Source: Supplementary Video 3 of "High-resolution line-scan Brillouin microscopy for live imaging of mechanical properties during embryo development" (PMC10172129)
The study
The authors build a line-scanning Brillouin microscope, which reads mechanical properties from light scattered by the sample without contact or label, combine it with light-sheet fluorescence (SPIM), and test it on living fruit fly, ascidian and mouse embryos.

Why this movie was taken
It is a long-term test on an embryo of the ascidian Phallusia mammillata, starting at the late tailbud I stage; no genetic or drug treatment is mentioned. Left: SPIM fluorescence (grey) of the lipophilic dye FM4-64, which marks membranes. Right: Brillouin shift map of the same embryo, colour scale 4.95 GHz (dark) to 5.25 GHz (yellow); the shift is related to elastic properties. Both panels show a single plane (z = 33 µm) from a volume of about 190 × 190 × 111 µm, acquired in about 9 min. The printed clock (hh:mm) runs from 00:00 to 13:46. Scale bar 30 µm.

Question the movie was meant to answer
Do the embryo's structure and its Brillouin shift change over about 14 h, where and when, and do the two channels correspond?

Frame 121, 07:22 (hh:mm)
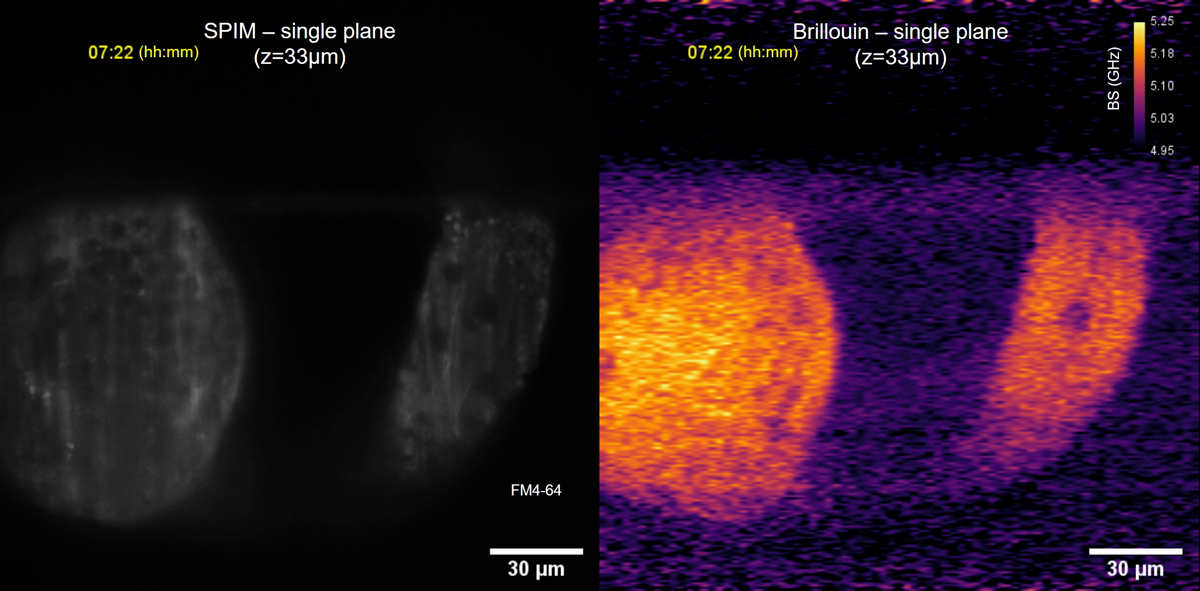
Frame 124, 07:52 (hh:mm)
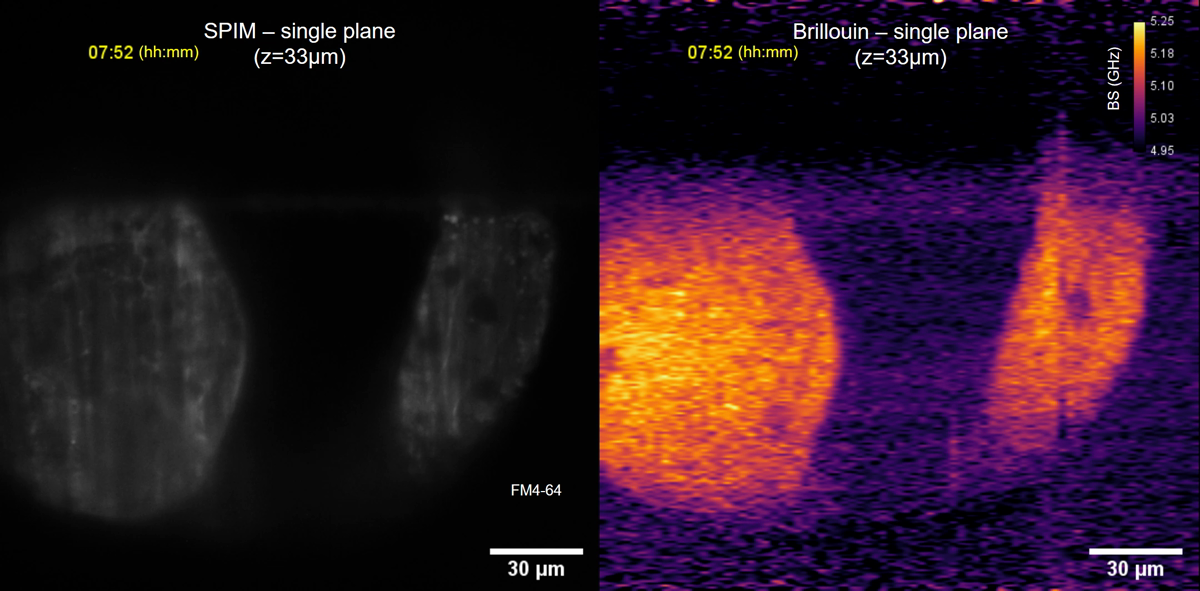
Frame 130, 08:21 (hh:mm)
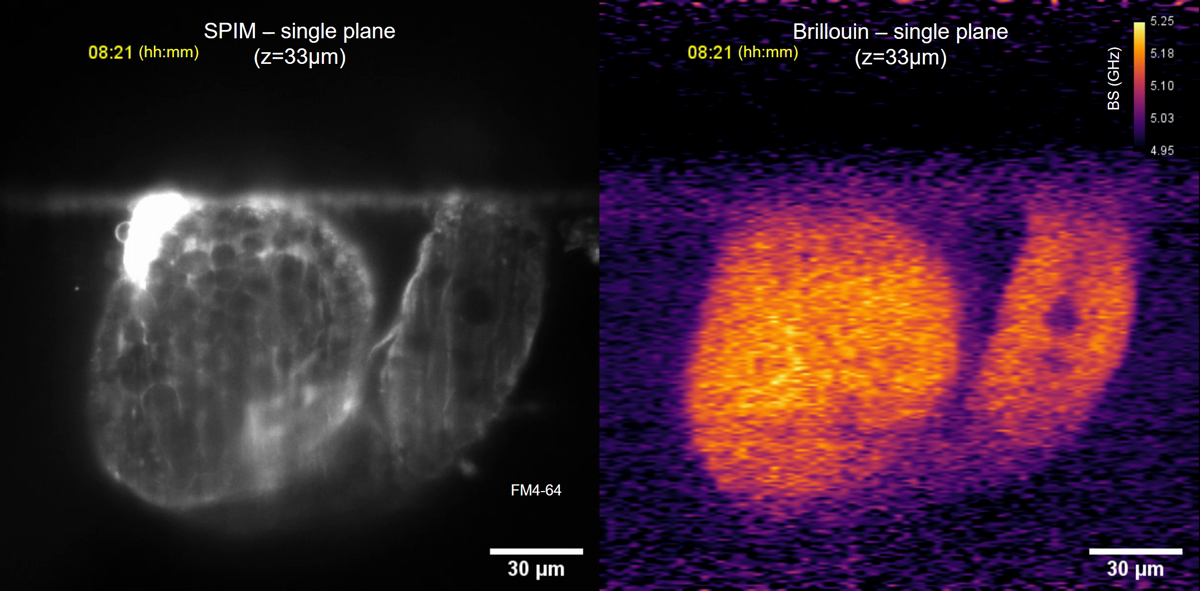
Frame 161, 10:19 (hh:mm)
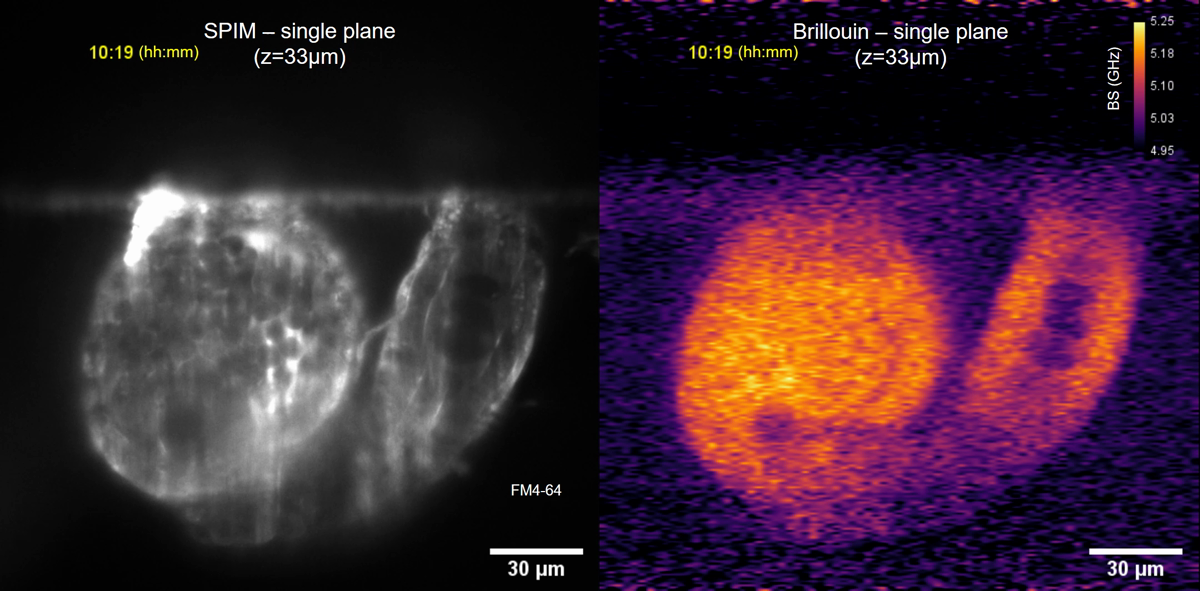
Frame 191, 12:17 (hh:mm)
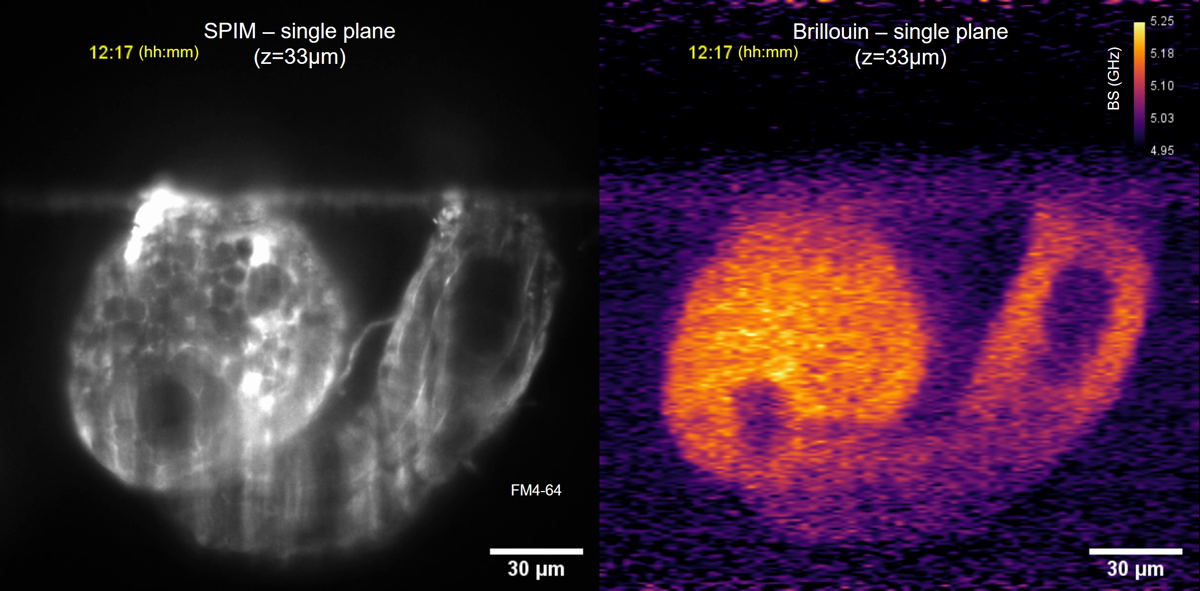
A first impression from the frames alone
One tail pocket balloons into a fat oval instead of a uniform axial tube. Seen: a single low-shift, dye-free pocket starts at about 06:23. It absorbs its neighbours, reaches about 42 by 19 µm by 12:17, then grows mainly in width while the convex wall bulges. The wall on the convex side looks thinner than the concave flank. Known: in other ascidians, lumens open between successive notochord cells and join into a tube. Inference: this local, lopsided inflation could be pressure-driven coarsening, with one pocket growing at its neighbours' expense. It could also be ballooning of a notochord that cannot lengthen, or a different cavity. The fainter patch proximal to it at 13:46 may be a lagging pocket. One plane cannot separate these.

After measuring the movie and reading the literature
Tail "balloon" looks like fused notochord pockets
In the one sea-squirt embryo filmed, the fat oval in the tail forms when a row of four or five small pockets grows and fuses, as known for the notochord of related species; whether the oval is a local swelling or a slanted cut through a longer tube cannot be settled from one plane.

What cannot be tested comes first. There is one embryo, no notochord label, no perturbation and no volume, so the identity of the cavity and any role of pressure are inferences.

The cavity itself is real in both channels. Local Brillouin contrast in the tail core deepens from -10 to -15 MHz before 05:24 to -32 at 06:23 and -65 at 08:21. At strict thresholds it measures 42 x 18 to 44 x 19 µm at 12:17 and 41 x 21 to 45 x 22 µm at 13:46, so the reader's size and the late widening stand. An earlier looser outline had suggested constant area; that was a threshold effect and is dropped.

It is not a single pocket. The membrane dye shows four minima in a row at 08:51 and five at 09:20, 8 to 16 µm apart. The central ones touch at 09:50, a thin partition crosses the oval until 12:47, and then it is gone. The nearest proximal pocket grew from 44 to 77 µm² before joining. A smaller, more proximal one did not: 32, 20, 16 µm². It may have shrunk, as coarsening predicts, or slid out of plane.

The lopsidedness is weak. Walls are equal at the widest level (13/12, then 10/11 µm), with a 3-4 µm difference only more proximally and earlier. The outer tail does not bulge: 42, 46, 43 µm, nor does it in projection.

Is the oval a swelling or a slice of something longer? In the companion projection at 13:46 the core lies at least 31 MHz below both flanks in 8 of 8 samples between 38 and 108 µm along the tail, whereas the oval covers 53 to 99 µm. At time zero 0 of 15 samples showed this. So the soft core outlasts the oval by about 10-15 µm at each end. Figure 3e shows the embryo slanted relative to the imaging plane, which would shorten a tube into an oval. Against this, the trough is deepest within the oval, and a maximum projection cannot tell a tube from a chain. I give the slanted cut 60%.

Overall I hold, at about 80%, that this is ordinary notochord lumen formation. In Ciona, pockets between adjacent notochord cells coalesce into one lumen, through tilting and crawling of the cells. The source paper names "vacuole formation and fusion" in the Video 3 legend without measuring it. What remains is a rough timetable for one Phallusia embryo, and about a one-in-ten chance that its lumen inflates unevenly.

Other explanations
1) Pressure-driven coarsening, one pocket growing at its neighbours' expense: about 8%. For: the first pocket leads throughout and the small proximal one faded (32 to 16 µm²). Against: the nearest neighbour grew (44 to 77 µm²) and then joined by contact with a visible partition. Pressure and fluid exchange are untested.
2) Local ballooning in a notochord that cannot lengthen, or imaging injury: about 7%. For: tail stays bent; strict outline grows in width at nearly constant length; deepest projected trough lies at the oval; FM4-64 brightens abruptly at 08:21. Against: no outer bulge, trough longer than the oval, paper reports normal development in 6 of 6 imaged embryos.
3) Another cavity (vacuole, blood space): about 4%. For: the authors call them vacuoles. Against: single axial row that fuses.
4) Display or focus artefact: about 1%. Against: seen in two channels. Stitch errors at 07:52 and 09:20 do not create it.

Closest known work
Nearest, opened: PMC9698811 (passages): in Ciona a pocket lumen forms between two adjacent notochord cells and pockets coalesce into a single lumen. Same: row, then fusion. Differs: Ciona, no Brillouin.
PMC11341064 (opened, passages): Ciona lumens expand between cells, cells tilt and crawl, lumens merge; cross-section measured.
PMC7661463 (opened, passages): review of the same sequence.
PMC13042197 (opened, passages): Ciona actomyosin resists lumen opening.
PMC2841060 (Dong 2009): tried, not in the open collection.
PMC8445475 (not opened; abstract opening only): hydro-osmotic coarsening theory, the kind of model behind the first reader's idea.
PMC10172129 (source, opened): names fusion in a legend.
Left as new: only approximate times and sizes for one Phallusia embryo.

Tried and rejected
- My own constant-area argument for a changing section: rejected after a threshold sweep.
- My claim that the soft core runs 130 µm: narrowed to arc 38-108 µm after comparing with both flanks and locating the oval.
- My blanket claim that neighbours enlarge: narrowed; one grew, one more proximal one did not.
- Local outer bulge and thin convex wall: tested, not found at the widest level.
- FM4-64 maximum projection too cluttered to outline a lumen.
- Automatic outlines of the trunk gap at 08:21-09:20 and of tail-base tissue before onset were discarded; 07:52 and 09:20 Brillouin frames have shift errors and were not used for size.

